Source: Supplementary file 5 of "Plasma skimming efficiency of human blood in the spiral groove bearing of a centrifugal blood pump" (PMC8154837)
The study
The authors circulate donated human blood, diluted with phosphate buffered saline to different hematocrits (about 0 to 40%), through a closed loop with a transparent centrifugal pump whose impeller is levitated by hydrodynamic bearings (4000 rpm, 5 L/min, 37 °C). They film blood in the narrow gap between the impeller and the bottom spiral groove bearing to assess plasma skimming, meaning a lower hematocrit in a side region than in the main flow.

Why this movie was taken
It is one of a series at different hematocrits; here the circulating blood is at 15%. It is a single greyscale view of unlabelled blood under a xenon lamp, through a zoom lens and high-speed camera (15,000 frames/s, 1/900,000 s shutter). The camera was set to view one groove and one ridge; neither is labelled in the frames. Impeller rotation is a possible source of change over time. No clock or scale bar is shown, and playback speed is not stated.

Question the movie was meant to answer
At this hematocrit, how much of the ridge area do red blood cells cover, how are they distributed, and does this vary during impeller rotation?

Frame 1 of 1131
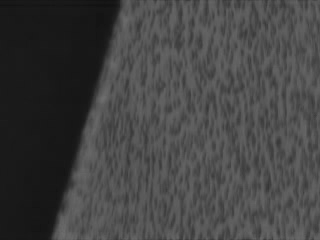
Human red cells, suspended in plasma and buffer at 15% hematocrit, are being carried through the thin film under a levitated impeller. The spinning impeller drags blood along the bearing. Spiral grooves pump it inward, and it spills over the ridges, where the narrow gap builds the pressure that holds the impeller up. In other narrow side channels, cells tend to stay in the faster, deeper stream because their size and deformability keep them off walls, so the side stream receives extra plasma. The experiment asks whether the ridge is skimmed this way, and whether skimming varies as the impeller turns.

The bright field is probably the ridge, where the blood film is thin enough for single cells to show by haemoglobin absorption. The dark region is probably the groove, whose cells cannot be resolved, so its hematocrit cannot be compared directly.

At this moment red cells populate the whole ridge, mostly as separate bodies or small overlapping groups with plasma between them. They are elongated in one shared direction, as expected if strong shear stretches and aligns them, although motion blur could add length. A strip beside the groove edge holds few distinct cells, perhaps a local plasma-rich layer, or an optical effect of the edge. One frame cannot show variation with rotation.

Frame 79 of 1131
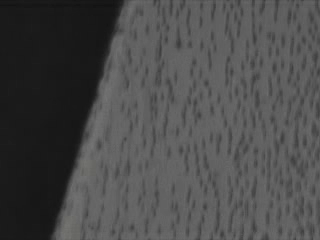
The ridge's red cell load falls, rises and falls again within this interval, so the supply of cells to this side region is unsteady. Coverage is dense at first, thins by about frame 40, recovers by about frame 63, then drops to its sparsest. Now single elongated cells, some in short files, travel with wide plasma lanes between them. At 4000 rpm this interval covers about 3 ms, a fifth of a turn. Rotation is thus a plausible driver, but repetition is not yet shown.

Cells are now scarcest over the ridge beside the groove and somewhat more numerous farther away. The depletion extends beyond the original edge strip, so optics alone is a weaker explanation. Probably impeller tilt or whirl alters the gap and how many cells enter. However, a thinner film would show fewer cells at the same hematocrit, so sparse coverage alone does not prove skimming.

Several compact dark bodies appear, each in a single view, possibly cell clumps or impeller marks. A larger dark patch also darkens the plasma between its cells, so it is probably impeller shading rather than crowding.

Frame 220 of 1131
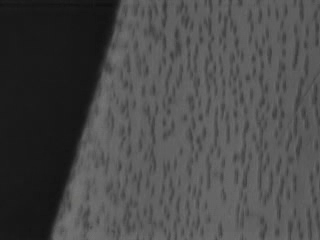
The ridge's red cell supply swings far more strongly here, from nearly cell-free plasma to dense cover and back. Cells almost vanish, crowd back in, thin again, then build to a dense peak before easing to the present moderate cover. At 4000 rpm this takes about 5.6 ms, or 0.4 of a turn, so these swings come faster than once per turn. That weakens simple impeller tilt as the sole cause; vanes or other repeated impeller features passing overhead could contribute, though their timing is not yet established.

Near-emptiness also favours real cell exclusion, because thinning alone would need the film to shrink several-fold in under a millisecond. Probably plasma enters while cells stay in the groove stream.

Depletion beside the groove is not permanent: as each refilling begins, cells become more numerous there than farther out, and they now reach the edge. Some dark spots stay put as cells pass, so they are probably surface marks or adhered material and should not count as coverage.

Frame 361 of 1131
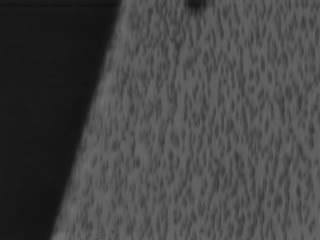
Red cell supply to the ridge keeps swinging, but plasma does not come as close to clearing it as before. Cover rises slightly, thins to scattered cells and single files, returns partly, dips again, then refills to dense within about 0.5 ms at 4000 rpm. It then thins slowly before ending near its fullest. The refill is too fast for cells to drift across streamlines, so a cell-rich batch is probably swept in from upstream.

In the dense phases cells overlap at slightly different angles, suggesting several depths are occupied. The film may therefore be thicker then, so gap change and skimming still cannot be separated. Cells first become scarce beside the groove, then crowd there as supply starts to return, before the whole ridge fills.

An oblique dark band sweeps from the groove across the ridge within about 0.2 ms. It darkens the plasma between its cells too, so it is probably a mark or shadow on the impeller and not only crowding. Compact dark bodies recur at different places within the turn; passing cell clumps or several impeller marks remain possible.

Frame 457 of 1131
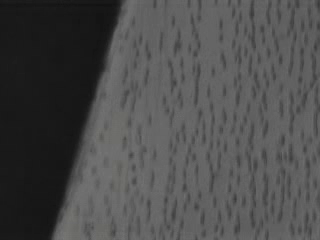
The ridge's red cell supply now repeats its course of one turn earlier, so impeller angle sets when cells and plasma arrive. The dense peak soon after the previous note, the thinning, the partial recovery and the collapse match those of frames 1 to 82 in order, depth and spacing. They return about 375 frames later, which at 4000 rpm is one 15 ms turn; this interval lasts about 4 ms. The individual cells are arranged differently each time, so it is the conditions that recur.

The final fall to sparse cover takes about 0.4 ms, so cells are swept off with the stream and not replaced, too fast for them to settle or drift away. The remaining cells run in single files with broad plasma lanes and are fewest near the groove. This fits cells failing to enter from the groove while plasma does, though the entry side is not certain.

Cells now align more closely than when crowded. Probably fewer layers occupy a thinner film, so gap change may add to skimming. An impeller tilt or uneven underside could produce both on each turn.

Compact dark bodies also return in the same order and lanes, so they are probably impeller marks, not cell clumps.

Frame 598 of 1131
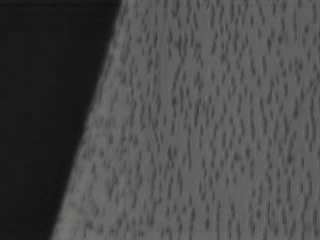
Plasma nearly clears the ridge of red cells twice here, with a dense refill between, so skimming is intermittent within each turn. Already sparse cover falls to a few scattered cells, becomes crowded, empties again, then builds to overlapping cells before easing to the present moderate, fairly even cover. Both clearances also occurred one turn earlier, near frames 95 and 160, with almost the same depth and timing. The exclusion is therefore locked to impeller angle.

At 4000 rpm the two near-empty states lie about 2.5 ms apart, a sixth of a turn, so several disturbances act per rotation, perhaps passing impeller features or unevenness of its underside.

The groove margin is not always cleared first: late in both near-empty phases cells are more numerous beside the groove while plasma occupies much of the ridge farther in. Cells therefore probably re-enter from the groove side as supply returns. Gap change could still contribute.

Now cells reach the margin, where they look blurrier, probably at another depth. A fixed oblique line, exposed when cells clear, is probably a surface scratch and should not count as coverage.

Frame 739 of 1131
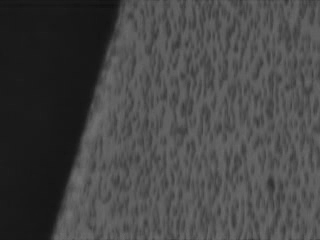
Red cells and plasma keep alternating over the ridge, but plasma never quite clears it here. Supply first rises slightly, then thins sharply, returns briefly, dips, refills to a crowded phase, thins more slowly, and ends close to its fullest, with overlapping cells reaching almost to the groove. One turn earlier, frames 223 to 364 showed the same milder clearance and refills, so this gentler stretch belongs to this part of the impeller. At 4000 rpm the two crowded phases lie about 2.4 ms apart, a sixth of a turn, matching the spacing of the last two near-empty states.

The cell-poor zone also moves. Plasma first occupies the groove side while files of cells persist farther in; within about 0.4 ms cells crowd nearer the groove and plasma widens farther in. In the dip that follows the groove side is depleted again. A uniform change in film thickness would not shift cells this way, so uneven streams are probably delivered at each impeller angle, with gap changes perhaps adding to the swings in total cover.

An oblique dark band crosses the ridge as it did one turn earlier, so it is an impeller feature rather than a batch of cells.

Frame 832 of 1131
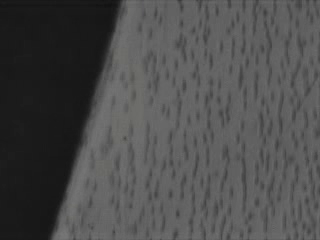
Plasma displaces red cells from the ridge twice more, and the second clearance goes deeper. Cells crowd to a peak, thin only moderately, refill to dense cover, and finally drop within about 0.5 ms to the present scattered cells and end-to-end files. The same peak, shallow thinning and steep collapse occurred at this stage of both earlier turns, near frames 1 to 82 and 376 to 457. The impeller is starting its third turn, and the ridge's supply follows it closely. At 4000 rpm the interval lasts under 4 ms, a quarter of a turn.

At the collapse cells become fewer beside the groove and more numerous farther in, so the shifting plasma lane of the last interval is not repeated. Probably plasma enters from the groove side while most cells stay in the groove stream. The remaining cells are closely aligned, so a thinner film with fewer layers may contribute.

Large dark bodies several cells wide pass during the refill. They match bodies seen one turn earlier, so they are impeller marks rather than cell clumps. The fixed oblique line reappears in the same place as cells clear, supporting a surface scratch.

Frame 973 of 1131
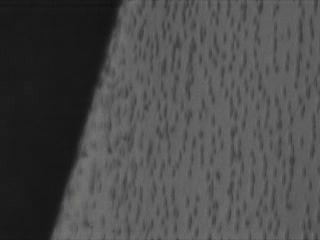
Plasma almost clears the ridge of red cells twice more before cells return and persist, so cell exclusion here is strong but short-lived. Cover falls to isolated cells, refills to dense, empties again to a few end-to-end files, then builds to a crowded, overlapping peak and eases to the present moderate cover. This is the third appearance of the same double clearance, after those near frames 95 and 160 and near 472 and 535. At 4000 rpm the two clearances lie about 2.4 ms apart, a sixth of a turn. A further, shallow dip falls about a sixth of a turn later, near frame 965, so a disturbance recurring several times per turn is probable, but its strength depends on impeller angle.

Cells now crowd toward the groove and thin farther in, so plasma entry from the groove side, my last reading, cannot explain every phase. Gap change and skimming may be linked: in an earlier study of a related pump, skimming efficiency at 1% hematocrit was 93% with a 21 µm ridge gap but 78% at 23 µm (cited in PMC11345322). Small changes in gap around the impeller might therefore switch cell entry on and off.

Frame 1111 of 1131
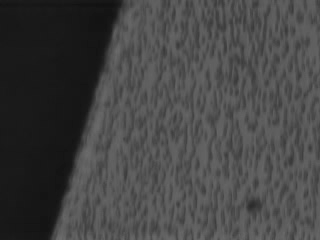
Plasma abruptly replaces much of the ridge's red cell supply, then cells return in two steps, thin once more and end close to their fullest cover. Moderate cover persists for about 1.5 ms at 4000 rpm, then falls to scattered cells and single files within about 0.6 ms. After a brief partial return and dip, the main refill takes about 0.5 ms, while the later thinning is more gradual, about 1.4 ms. The same sequence occupied frames 223 to 361 and 598 to 737, so these sudden changes recur at one impeller angle and are not chance batches.

Cells become scarce beside the groove as cover first falls, then crowd there as supply begins to return, before filling the ridge.

Cells now overlap and lie at more varied angles than those in files. Probably the film is thicker and holds more layers, so fuller cover may partly reflect added depth.

Two compact dark bodies pass together during the second thinning, and the oblique dark band returns. These features recur from turn to turn, so impeller marks explain them better than clumps.

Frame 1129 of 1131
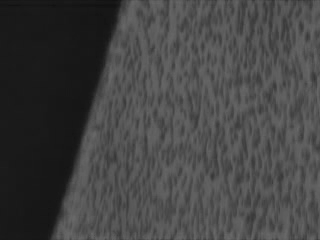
Red cells keep the ridge well covered throughout this interval, about 0.7 ms or a twentieth of a turn at 4000 rpm. This is the densest stage of the turn, also reached near frames 1, 377 and 753, so crowding here is set by impeller angle.

A dark patch with a sharp oblique front appears beside the groove, then alternating darker and lighter bands cross the ridge within about 0.2 ms. The same front and bands passed one and two turns earlier, and the plasma between the cells darkens with them. They are therefore mainly impeller shading, not cell-rich batches: cells themselves stay dense and fairly even across the ridge. No cell can be followed between views, so fresh blood has replaced the whole field each time.

Dark bodies of different sizes appear at separate places, and matching ones passed on earlier turns, so they are probably impeller marks.

Overall, cover at 15% hematocrit ran from nearly cell-free to crowded in the same order on each turn. Skimming here is probably intermittent and tied to rotation, with gap change unresolved.

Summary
Shear from the spinning impeller carries human red cells through the thin film of the bearing. The bright area is probably the ridge, and the dark area the groove, whose cells cannot be resolved. Red cell cover repeats every 375 frames. At 4000 rpm that is one 15 ms turn, so the movie spans three turns, about 45 ms; the file probably shows some camera frames twice.

Each turn follows the same course. Cells are densest near its start (frames 1, 377, 753, 1127), thin to files at frames 79, 457 and 832, and nearly vanish around frames 95, 472 and 850. They refill, nearly vanish again (160, 535, 910), return to moderate cover (220, 598, 973), thin again (277, 653, 1027), then rebuild to dense (361, 739, 1111).

Steep clearances and refills take only about 0.5 ms, so blood of different cell content is swept through. Plasma skimming probably acts intermittently, as cells stay in the groove stream while plasma enters. Something that turns with the impeller, such as tilt or an uneven underside, probably changes the gap, how many cells enter and how many layers are seen.

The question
The movie answers most of it. Red cells covered from about 5–10% of the ridge to at least half of it, or about 85–90% by a looser measure that also counts shading; the average was roughly 35–47%.

Cells were scarcest beside the groove in some thin phases, but crowded there as supply began to return (105, 481, 657).

Coverage clearly varies with rotation and is locked to impeller angle: its course correlates at 0.98 from turn to turn. The strongest component recurs about six times per turn, with very uneven strength. The series movies at 10% and 20% hematocrit show a similar sequence, with lower and higher cover respectively, so the cause is probably mechanical. Groove hematocrit cannot be read and film thickness is unknown, so cover alone cannot prove or measure skimming.

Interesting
A tiny gap change may switch skimming. An earlier study of a related pump found efficiency of 93% with a 21 µm ridge gap and 78% at 23 µm, at 1% hematocrit (cited in PMC11345322). I am confident of the angle lock, but only moderately of gap as its cause. Simultaneous gap measurement against impeller angle would test this.

Red cells travel in end-to-end files when sparse (457, 832). Separate cells look about three times as long as wide in both sparse and crowded phases, aligned with impeller motion, but their angles spread about twice as much when crowded. More layers or more collisions could explain this. Rigidified cells, and buffer that prevents aggregation, would separate shear from cell interaction.

Compact dark bodies and an oblique dark band return each turn in the same lanes and order. They are almost certainly impeller marks, not cell clumps, so they carry no sign of thrombosis. Filming cell-free fluid would confirm this.

